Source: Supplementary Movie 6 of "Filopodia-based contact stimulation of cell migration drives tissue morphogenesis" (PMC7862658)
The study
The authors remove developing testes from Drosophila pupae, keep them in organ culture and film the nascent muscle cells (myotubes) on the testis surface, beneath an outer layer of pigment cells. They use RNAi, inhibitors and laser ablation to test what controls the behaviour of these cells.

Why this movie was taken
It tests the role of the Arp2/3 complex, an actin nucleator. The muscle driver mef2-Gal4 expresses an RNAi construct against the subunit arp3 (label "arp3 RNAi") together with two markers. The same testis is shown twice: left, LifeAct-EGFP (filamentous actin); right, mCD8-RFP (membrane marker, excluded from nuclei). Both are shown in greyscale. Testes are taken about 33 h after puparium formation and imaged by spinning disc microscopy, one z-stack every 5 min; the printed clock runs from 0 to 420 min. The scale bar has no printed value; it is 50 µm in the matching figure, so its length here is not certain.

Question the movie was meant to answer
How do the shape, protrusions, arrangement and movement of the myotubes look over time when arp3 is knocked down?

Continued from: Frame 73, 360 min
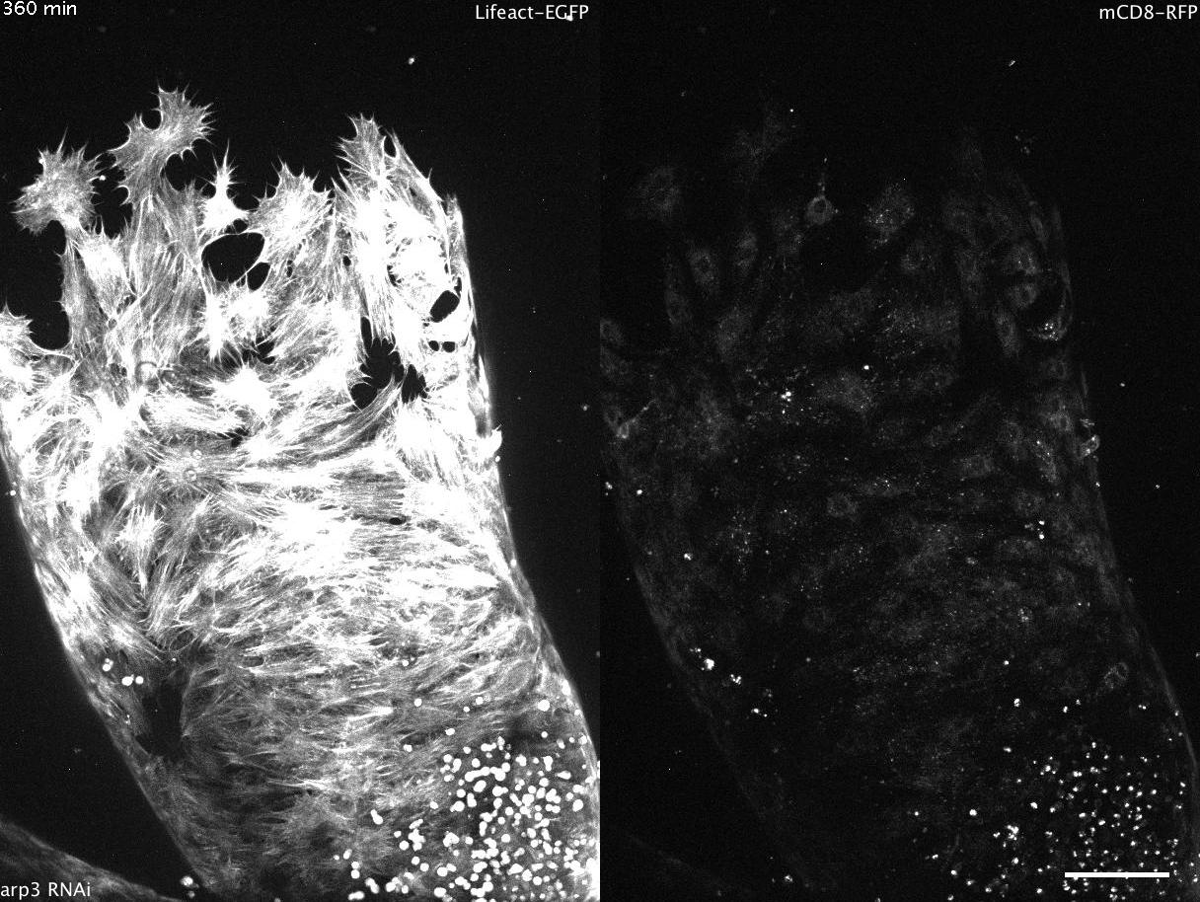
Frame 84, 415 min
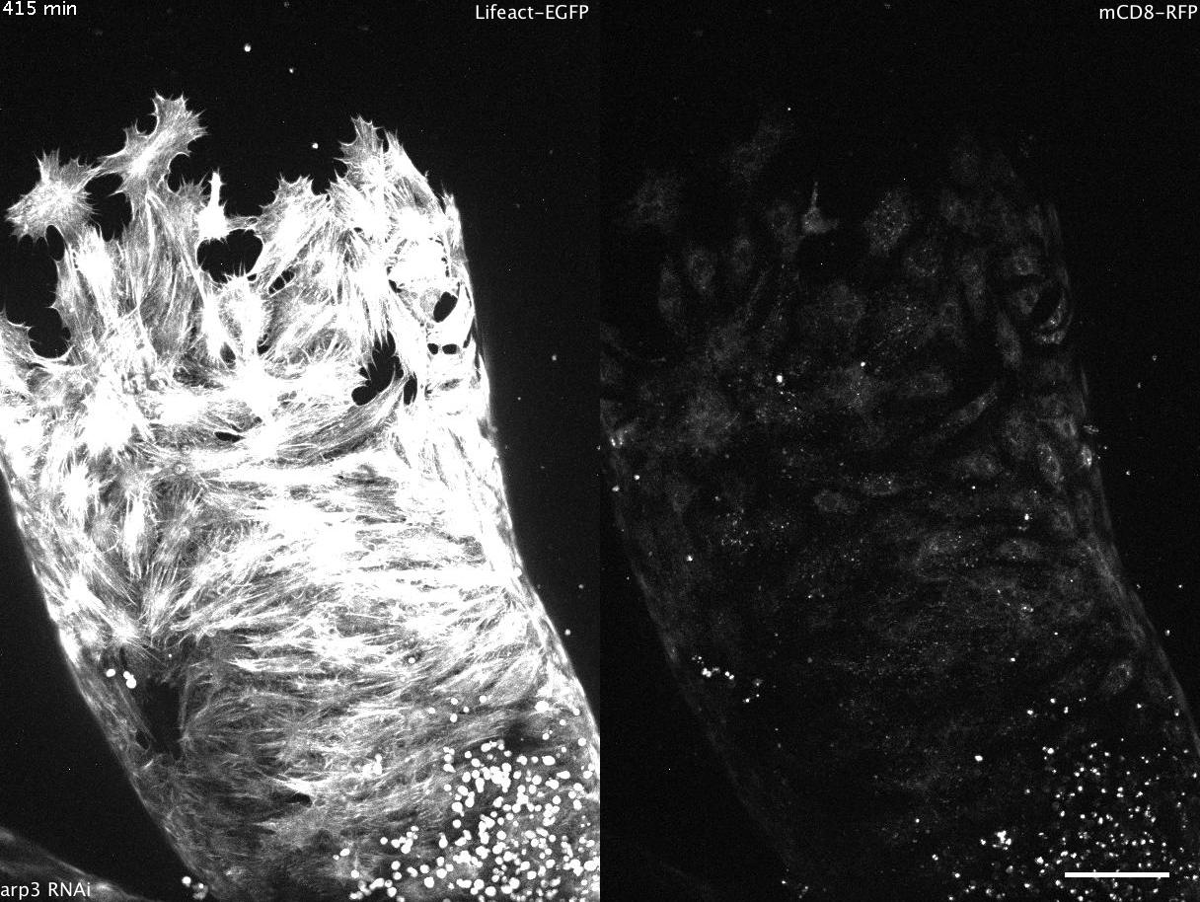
The myotubes end the recording still reshaping holes at the front, with no net advance. The compact star cell stretches its forward process until about 390 to 395 min, then shortens by 415 min. mCD8-RFP follows both phases, so the cell itself extends and pulls back, probably because its tip fails to hold against the tension behind it. Spiky edges push into the front hole from behind, so its smooth outline turns angular while its area falls only a little. Processes in the lateral opening thicken and cut off a small side hole.

The last trace of the central gap does not seal: it widens briefly around 370 min and remains a slit at 415 min. Another slit opens near the base by about 375 to 380 min.

Beside the lateral opening, mCD8-RFP now clearly outlines an elongated cell lying along the curved LifeAct bundle, which supports linked cell elongation and actin alignment, at least locally. Overall, spike-based motility and transverse order persist under arp3 knockdown. Untreated testes share both features, so neither shows a need for Arp3; what remains in doubt is whether the stalled, divided front does.

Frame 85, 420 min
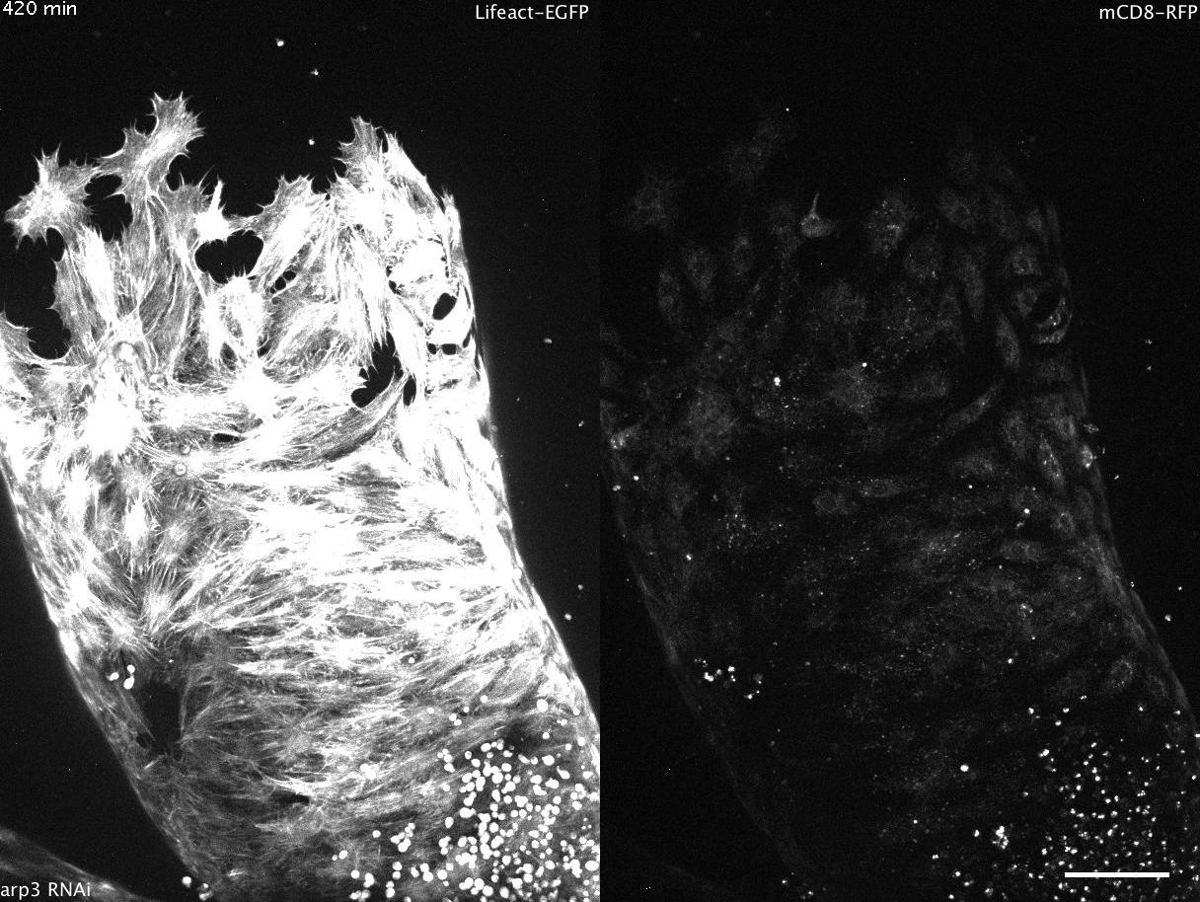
The myotubes change little in these last five minutes, and the sheet ends incomplete. The compact star cell continues its retreat: its forward process shortens and narrows in LifeAct, while mCD8-RFP shows a more rounded body at its base. Its tip has probably lost its grip, so tension draws the cell back toward the arcs that still tether it. A neighbouring front cell shows a longer, fine spike, so protrusion continues without visible advance.

The front hole, the lateral opening and the slit in the central gap all remain, and the transverse LifeAct bundles hold their order. Over seven hours, arp3-knockdown myotubes kept their spikes, exchanged contacts and sealed most of the gap area in the sheet, but the front divided and moved only a little. Untreated myotubes also use spikes without broad lamellipodia, close holes and align actin across the testis, so these abilities probably do not depend heavily on Arp3. Reduced branched actin may slow the advance or weaken contacts at the front, but with one testis and possible residual Arp3 this stays a guess.

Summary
Nascent myotubes move over the testis as a connected sheet, balancing protrusion into free space against cell contacts. With arp3 knocked down, LifeAct spikes fringe free edges throughout, without evident broad lamellipodia, as in untreated testes of this study. At 0 min the sheet is dense toward the base and perforated near the front. Until about 85 min, cells break and remake bridges, and a round hole opens near the base and widens. Spiky edges then invade that hole, sealing it by about 170 min. A thin tether across the lateral opening is absorbed into the sheet edge by about 185 min, so links can act as scaffolds for closure. From about 195 to 250 min, star-like actin arrays in the rear give way to roughly parallel transverse bundles. Meanwhile, front cells separate into spike-tipped projections, clear at 250 and 360 min; the front gains modest ground until about 270 min and then stalls. Enclosed holes fall from about 6% of the covered area to about 1%, yet at 420 min the front, lateral and flank holes and a slit in the central gap remain open. Spike tips probably grip and pull, while tension closes some gaps, breaks sparse links and aligns actin where contacts are dense.

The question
The movie answers partly. It shows clearly that arp3-knockdown myotubes become star-shaped or elongated and keep thin spikes. They exchange neighbours and seal many rear gaps, but the front stays perforated (0 and 85 min) and splits into projections (250 to 420 min). The front edge moves about 25 µm over the first 270 min if the bar is 50 µm, with organ drift removed approximately, and gains nothing after that.

Comparison with the study's other movies narrows the reading. Untreated myotubes also have spikes and no lamellipodia, open and close round holes, and gain transverse actin, so these features are not caused by Arp3 loss. One untreated testis, labelled with a different driver, also forms front lobes and keeps holes, but its front moves several times farther by eye; slower advance is therefore the best candidate effect. With the Arp2/3 inhibitor CK666, holes grow large, smooth and lasting, a stronger defect than here. With the formin inhibitor SMIFH2, the sheet falls apart into separate cells. The weaker RNAi effect could mean residual Arp3, an off-target drug effect or different timing; depletion is not measured, and each condition rests on one or a few testes. mCD8-RFP is often too faint to trace cell borders.

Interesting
First, rear actin becomes transverse and partly converges on a focus beside the persistent flank hole (250 to 420 min). Untreated sheets align too, and wild-type myotubes at the testis base elongate as they build the sheath (PMC5769643), so the knockdown probably leaves this maturation intact. Tension across the sheet could pre-pattern circumferential muscle. The alignment is clear; its cause is uncertain. Cutting bundles and measuring recoil would test this.

Second, hole margins may influence closure. The basal hole stayed round and grew until about 90 min, then shrank once spiky edges entered, whereas several smooth-edged front gaps persisted. The large, smooth holes under CK666 fit the same pattern. Contractile arcs might resist protrusive closure, and branched actin might help spikes overcome them. Confidence is low to moderate, because margins change and few holes were followed. Myosin imaging and laser cuts of arcs, with closure rates measured, would test it.

Third, compact, rounded bodies bright in both channels become conspicuous at the base (85 to 420 min). Similar bright bodies lie at the base of the CK666-treated testis, so they are probably not specific to arp3 knockdown. They could be dying muscle-lineage cells, debris or autofluorescent cells from other tissue. The bodies are clear; their identity is unknown. Caspase, nuclear and blood-cell markers, plus unlabelled testes, would distinguish these.

